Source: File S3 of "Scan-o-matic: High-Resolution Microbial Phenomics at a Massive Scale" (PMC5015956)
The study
The authors build an automated system that grows arrays of baker's yeast (Saccharomyces cerevisiae) colonies on solid agar in desktop scanners, images them by transmitted light, and converts pixel values into cell numbers and growth curves.

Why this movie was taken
It is one of three animations linking colony images to growth curves. No individual legend is available; strain and medium are not stated. Left: false-colour image of one colony position, with its time in hours; axes are probably scan pixels (600 dpi, about 42 µm each). Colour probably reports cells per pixel, from dark blue (low) to turquoise (higher), as in a similar figure of the paper. No fluorescent marker is used. Middle: a surface plot, apparently of the same data. Right: population size (cells, log2 axis) against time; the whole curve is drawn from the start, and green shading appears to mark elapsed time. 217 frames, default interval 20 min; printed clock 0.0 to 71.3 h.

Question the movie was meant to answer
How does the image of a single colony relate, over time, to its population growth curve?

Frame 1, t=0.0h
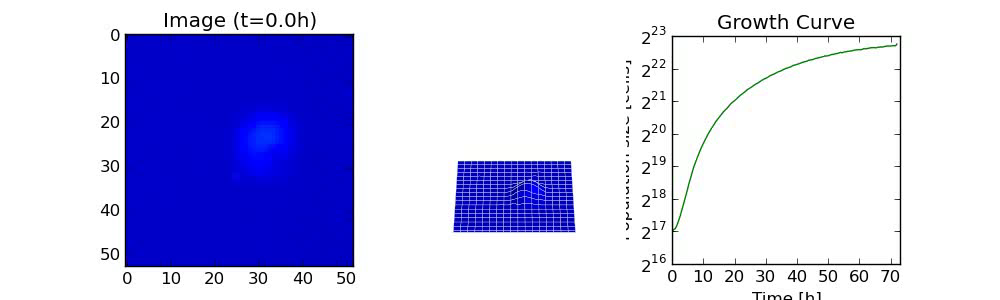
The system is a colony of budding yeast fed only from below. Each cell takes up sugar and nitrogen diffusing through the agar, grows, and buds off a daughter. Because yeast cannot swim, daughters stay beside their mothers, so division piles cells upward and pushes the margin outward. In yeast colonies generally, crowding eventually makes nutrient diffusion limiting, oxygen runs short inside, and cells on glucose can shift from fermentation to respiring the ethanol they made. The experiment converts the light blocked by cells into cell number, testing how local thickening and spreading add up to the population curve.

At 0 h the population is a freshly deposited inoculum of about 2^17 (130,000) cells. They form a thin, lopsided patch roughly half a millimetre across, densest on one side and tapering into a sparser tail, with a possible tiny satellite deposit nearby. That unevenness probably reflects how the pin transferred cells, not growth. The low mound on the surface plot shows cell density, not necessarily true height.

The pre-drawn curve begins almost flat, consistent with cells adjusting to fresh medium before budding at full rate. It then forecasts under six doublings, to nearly 7 million cells, most of them in the first day.

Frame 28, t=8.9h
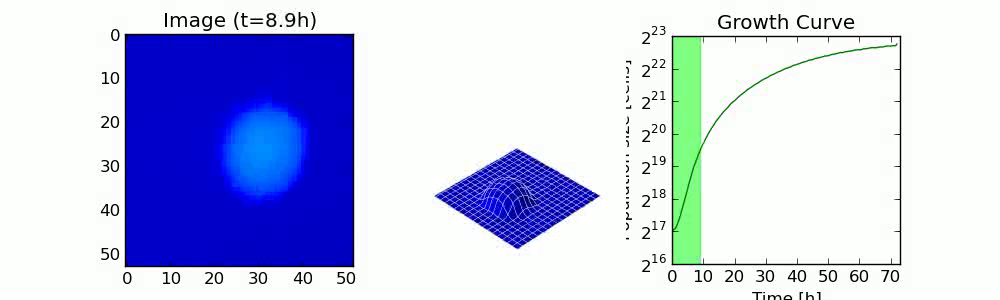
The yeast have left their brief lag and gone through their fastest budding. After barely increasing in the first hour or so, the population doubles about every three hours, then slows from about 7 h to a doubling time of four to five hours. It reaches roughly 2^19.5 (about 750,000 cells), a five- to sixfold gain.

The cells add mass in two ways at once. The patch widens to about 0.8–0.9 mm, roughly tripling its area, while its densest part gains about 1.9-fold in cells per area, seen as the taller, broader dome. Spreading therefore contributes at least as much as thickening. Some apparent spreading may be sparse edge cells multiplying into the detectable range.

The lopsided inoculum becomes a nearly round colony with a fairly even interior. The sparse tail fills in, probably because its cells have more nutrients per cell and room to bud, while crowded cells slow sooner. The tiny satellite gains nothing measurable in the first three hours, while the population well over half again increases, and the colony then grows over it; it is more likely a mark or debris than budding cells. The early slowing suggests local supply is starting to limit growth, although no nutrient is measured here.

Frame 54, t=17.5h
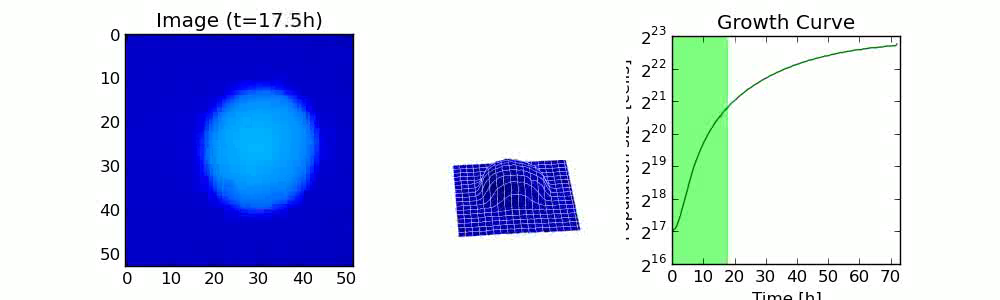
The colony is now growing more by spreading than by thickening. Its cells have multiplied about 2.4-fold, from roughly 750,000 to 1.8 million, while the colony has widened to about 1.1–1.2 mm, nearly doubling its area. Cells per area have therefore risen only modestly, by perhaps a quarter, so thickening contributes less than it did before. The margin advances about 15–20 µm per hour on average, or a few yeast cell widths, probably because budding cells push daughters onto less depleted agar. The advance is uneven: the flank nearest the image border gains only about two-thirds of what the opposite flank does.

Doubling time lengthens from about 5 h to about 10 h, yet the population adds roughly 120,000 cells per hour throughout. Such nearly linear growth suggests that supply, rather than each cell's maximum budding rate, now sets the pace. Nutrients reaching the base and edge are shared among more cells, so the crowded centre probably divides less often. A gradual shift toward respiring ethanol could also slow budding; cell counts cannot distinguish these, and no abrupt pause marks a shift.

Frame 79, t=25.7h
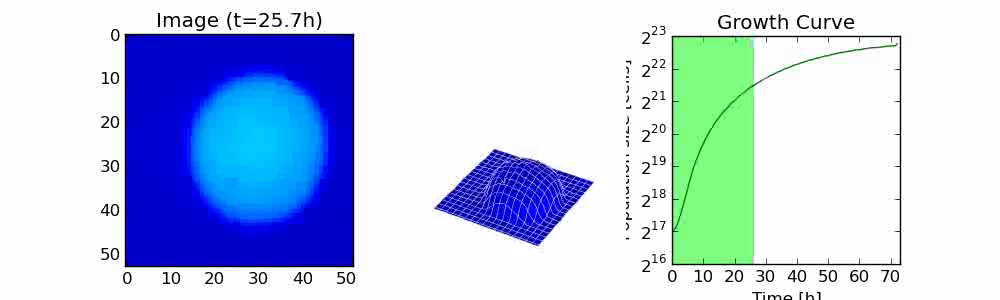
The colony keeps widening and thickening, but each cell now contributes less. The population rises from about 1.8 to 3 million, around 1.6-fold, so average doubling time stretches to roughly 11–12 h. Net production stays near 130,000–140,000 cells per hour, close to the earlier rate given how coarsely the curve can be read, and this supports the idea that a shared supply sets the pace.

The colony widens to about 1.35–1.4 mm, gaining some 40% in area, so spreading still accounts for most of the increase. Cells per area rise perhaps 15–20%, including at the centre, where the dome becomes denser. The middle has therefore not stopped accumulating cells. Probably its agar-facing cells still bud and lift older ones, although cells pushed in from neighbouring regions could contribute.

The margin advances roughly 13 µm per hour on average, somewhat slower than before, and not evenly: the flank nearest the image border gains about two-thirds, or less, of the distance covered by the opposite flank. Its edge cells are probably less well supplied, though the image does not show why. No step in the curve marks a metabolic switch, so fermentation and respiration may overlap across differently supplied cells.

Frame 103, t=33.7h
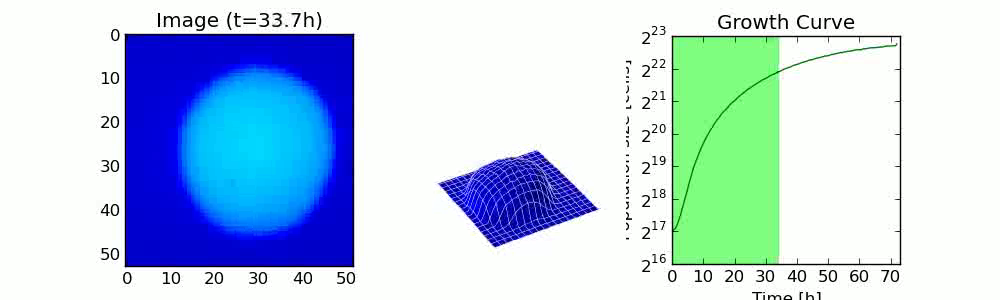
The colony still spreads, but its cells are losing productivity per unit of agar they occupy. The population rises from about 3 to 4 million, so average doubling time lengthens to roughly 18–19 h. Net production is about 130,000 cells per hour, hardly different from before, although the footprint has grown by about a quarter to a third, reaching about 1.5–1.55 mm across.

That mismatch refines the supply idea: if fresh agar at the margin were as rich as before, a longer edge should yield more cells per hour. Instead, each stretch of edge adds fewer, probably because the colony has already drawn nutrients from the agar ahead of it; neighbouring colonies, if present, could add to this. Slower respiratory growth is an alternative.

The margin advances about 10–12 µm per hour, slower than before. Spreading accounts for most of the gain, while cells per area rise only about 5–10%, with slight further densening at the centre. Both changes are gradual, with no sign of a sharp metabolic switch.

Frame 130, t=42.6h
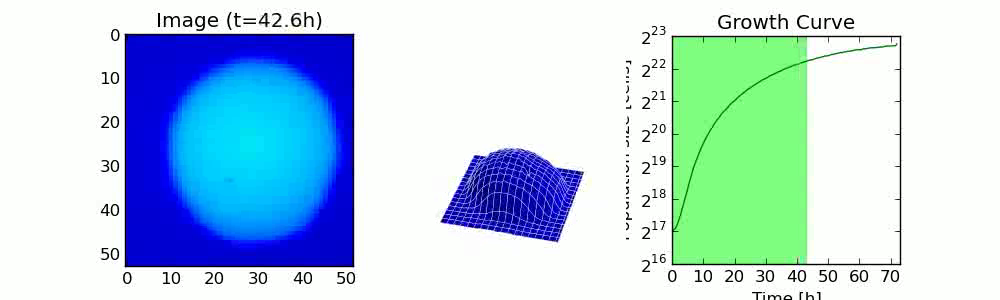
The colony's steady output is beginning to fall, not merely being shared among more cells. Its population rises from about 4 to nearly 5 million, so average doubling time stretches to roughly 27–30 h. Net production drops to perhaps 100,000–115,000 cells per hour, a little below the 120,000–140,000 of the previous day, so the nearly linear phase is ending. The total supply reaching the colony is therefore probably shrinking as its reserve in the surrounding agar runs down. Slow growth on leftover ethanol, or more cells entering quiescence, could contribute. Cell death is not separable here, because dead cells that stay intact still block light.

The colony widens to about 1.7 mm, gaining roughly a fifth in area, as its margin advances about 9 µm per hour on average. Spreading still supplies most new cells. The centre becomes slightly denser, so its cells are not simply thinning out to feed the margin; some budding probably continues beneath it.

The outline is visibly flattened along the lower flanks, and the flank nearest the image border advances about half as far as the opposite one. Edge cells there are probably less well fed. The decline is smooth, again without a visible switch.

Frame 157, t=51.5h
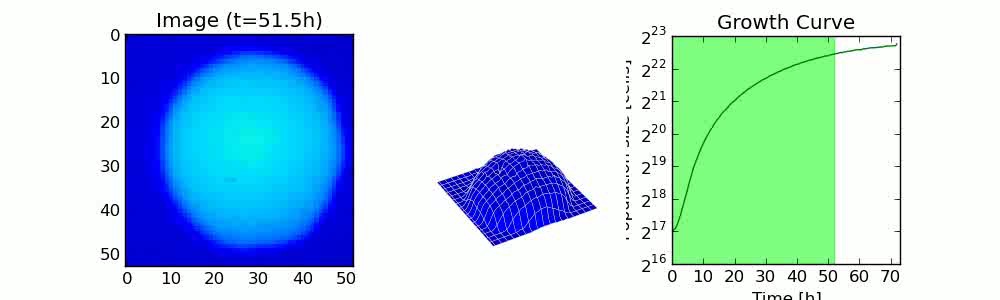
The colony keeps slowing as its cells live on a dwindling supply. The population rises only about 15–16%, from nearly 5 to about 5.7–5.8 million, stretching average doubling time to over 40 h. Net production is roughly 90,000 cells per hour, clearly below the last interval.

The colony widens to about 1.8 mm, and its margin advances roughly 7 µm per hour. Its area also grows by about 13–15%, so spreading accounts for nearly all the gain and average cells per area barely change. The densest central zone still broadens, so accumulation there has not stopped.

The lower flanks remain flattened, with a blunt corner pushing out between one of them and the lowest edge, and the flank nearest the image border advances less than half as far as the opposite one. The restrained edge cells probably find less food, perhaps because neighbours compete: the image is about 2.2 mm wide, close to a dense array's spacing, although no neighbour is visible. In other yeast plates, colonies do lose their circular outline near neighbours (PMC11058853). Uneven agar or founding cells could also explain it. The smooth slowdown fits depletion, slow respiration and growing quiescence equally well.

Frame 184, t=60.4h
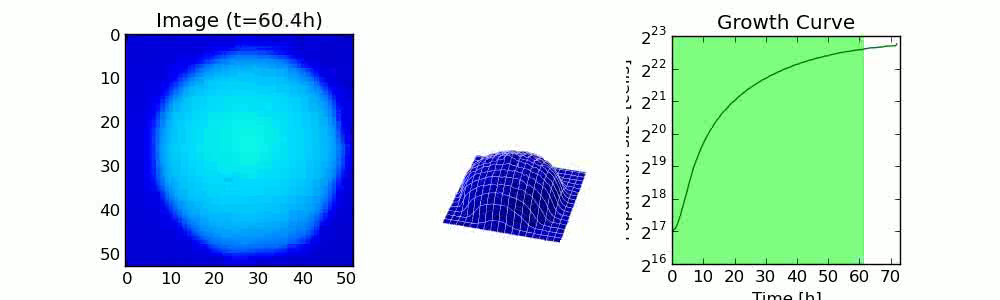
The colony is settling into very slow growth, with most of its expansion already behind it. Its population rises only about 10–12%, to roughly 6.4 million cells, so average doubling time lengthens to around 55–60 h. Net production is perhaps 70,000–75,000 cells per hour, down from about 90,000, so the decline is gradual rather than an arrest.

The colony widens to about 1.9 mm, its margin advancing roughly 5 µm per hour, about one cell width. Area gains about 10%, again matching the population, so average cells per area hardly change. The dense central zone broadens slightly, giving a fuller dome and suggesting that the interior is not losing much cell mass.

The lower flanks stay flattened, so whatever restrains them persists. One side hardly advances, but a small image shift could explain that. Most cells are probably quiescent or budding slowly on scarce nutrients or ethanol, but cell count reveals neither state nor viability.

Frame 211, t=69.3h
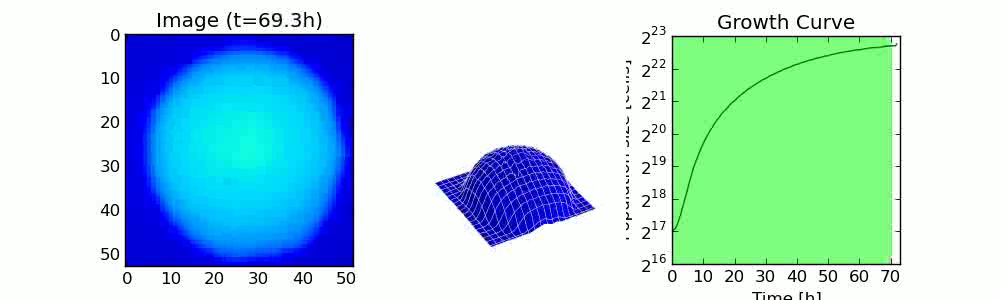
The colony has nearly stopped multiplying, though its margin still creeps outward. Its population rises only about 7–8%, to just under 7 million cells, so average doubling time lengthens to roughly 80–100 h. Net production is perhaps 45,000–60,000 cells per hour, lower again than in the last interval, and the curve is almost level by the end. Most cells are therefore probably quiescent, while a minority near the agar or edge still bud on what diffuses in; neither state is measured.

The colony widens to about 1.95 mm, with its margin advancing only a few micrometres per hour. The dense central zone broadens a little, so the interior still shows no net loss of cell mass.

One flank now meets the image border, where the density surface no longer falls fully to background. If counting stops there, a few cells may be missed, slightly exaggerating the plateau. The slowdown began long before, however, so depletion or slow respiration remains the likelier main cause.

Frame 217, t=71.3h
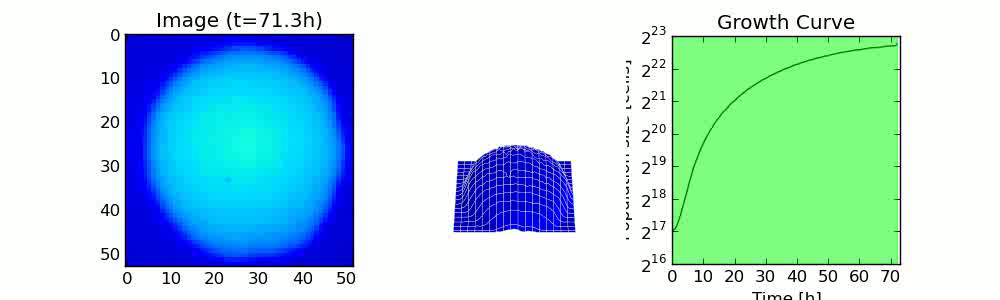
The colony shows no resolvable growth in these last two hours, as expected of mostly idle cells: at the recent rate, they would add only about 2%, below what the curve can show. The tiny upturn at the curve's end is probably measurement or smoothing noise, not renewed budding. The flank at the image border now sits about a pixel farther inside it, most likely a registration shift, because yeast cannot crawl back. The changing dome view is only rotation.

Over the whole run, roughly 130,000 cells became about 7 million, some 50-fold or nearly six doublings. The footprint grew about 15-fold, so cells per area rose only three- to fourfold, mostly early. The curve thus combines early thickening with prolonged spreading. Its smooth bend fits progressive nutrient depletion, but cannot separate this from slow respiration or quiescence, and the population never clearly reaches a true plateau.

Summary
Yeast in a colony cannot swim, so each new bud thickens the pile or pushes its margin outward, while food arrives only by diffusion through the agar. At 0 h, about 130,000 cells formed a lopsided patch roughly half a millimetre across. After a brief lag they doubled about every three hours, and by 8.9 h they had become a nearly round dome of about 750,000 cells, having both widened (roughly threefold in area) and thickened (nearly twofold at the densest part).

From then to about 34 h, spreading dominated. The population gained a roughly constant 120,000–140,000 cells per hour, suggesting that supply rather than maximum budding rate set the pace. Output then fell, gently at first, to about 90,000 per hour around 47 h and near 50,000 at the end, and the margin slowed from 15–20 µm per hour to a few micrometres. By 71.3 h, about 7 million cells covered a colony nearly 2 mm wide, still without a clear plateau. Depletion, slow respiration and quiescence all remain possible causes.

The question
The movie answers this partly. It shows clearly that the curve combines two processes. Its steep early part accompanies widening, filling-in and most of the thickening (0 to 8.9 h), while its long bend accompanies mainly spreading (17.5, 42.6 and 60.4 h). Footprint grew about 15-fold and cells per area three- to fourfold, together matching the roughly 50-fold gain, so area alone would underestimate growth.

The match is not independent proof, because curve and density image apparently derive from the same pixels. The movie shows neither the calibration nor a separate cell count. It also cannot explain why growth slows, or tell living cells from intact dead ones.

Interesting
First, net production stayed nearly constant from about 9 to 34 h although the colony's area roughly tripled. This could mean diffusion-limited supply: yeast columns fed only from the agar below also grow at a constant rate (PMC4052359). But linear growth has also been described for yeast respiring ethanol in liquid (PMC12101049). I am moderately confident of the pattern, less of the cause. Varying glucose, agar depth and neighbour distance, with a respiration-deficient strain alongside, would help separate them.

Second, the colony expands unevenly. From 17.5 to 51.5 h the flank nearest the image border advanced only about half as far as the opposite one, and the lower flanks are visibly flattened from about 34–42 h to the end. Neighbours drawing on the same agar could restrain edge cells, as on other yeast plates (PMC11058853), but none is visible here. I am fairly sure of the shape and unsure of the cause. Growing the colony with selected neighbours removed, in a wider field, would test it.

Third, a small low-density spot stays in place inside the colony from about 20 h to 71.3 h, where the tiny satellite lay at 0 h. That satellite did not grow in the first three hours, so both may be one fixed mark, such as a pin dent or debris, rather than cells. Confidence is low, since it spans only a pixel or so. Higher-resolution imaging of the agar before and after pinning, plus viability staining, would settle it.

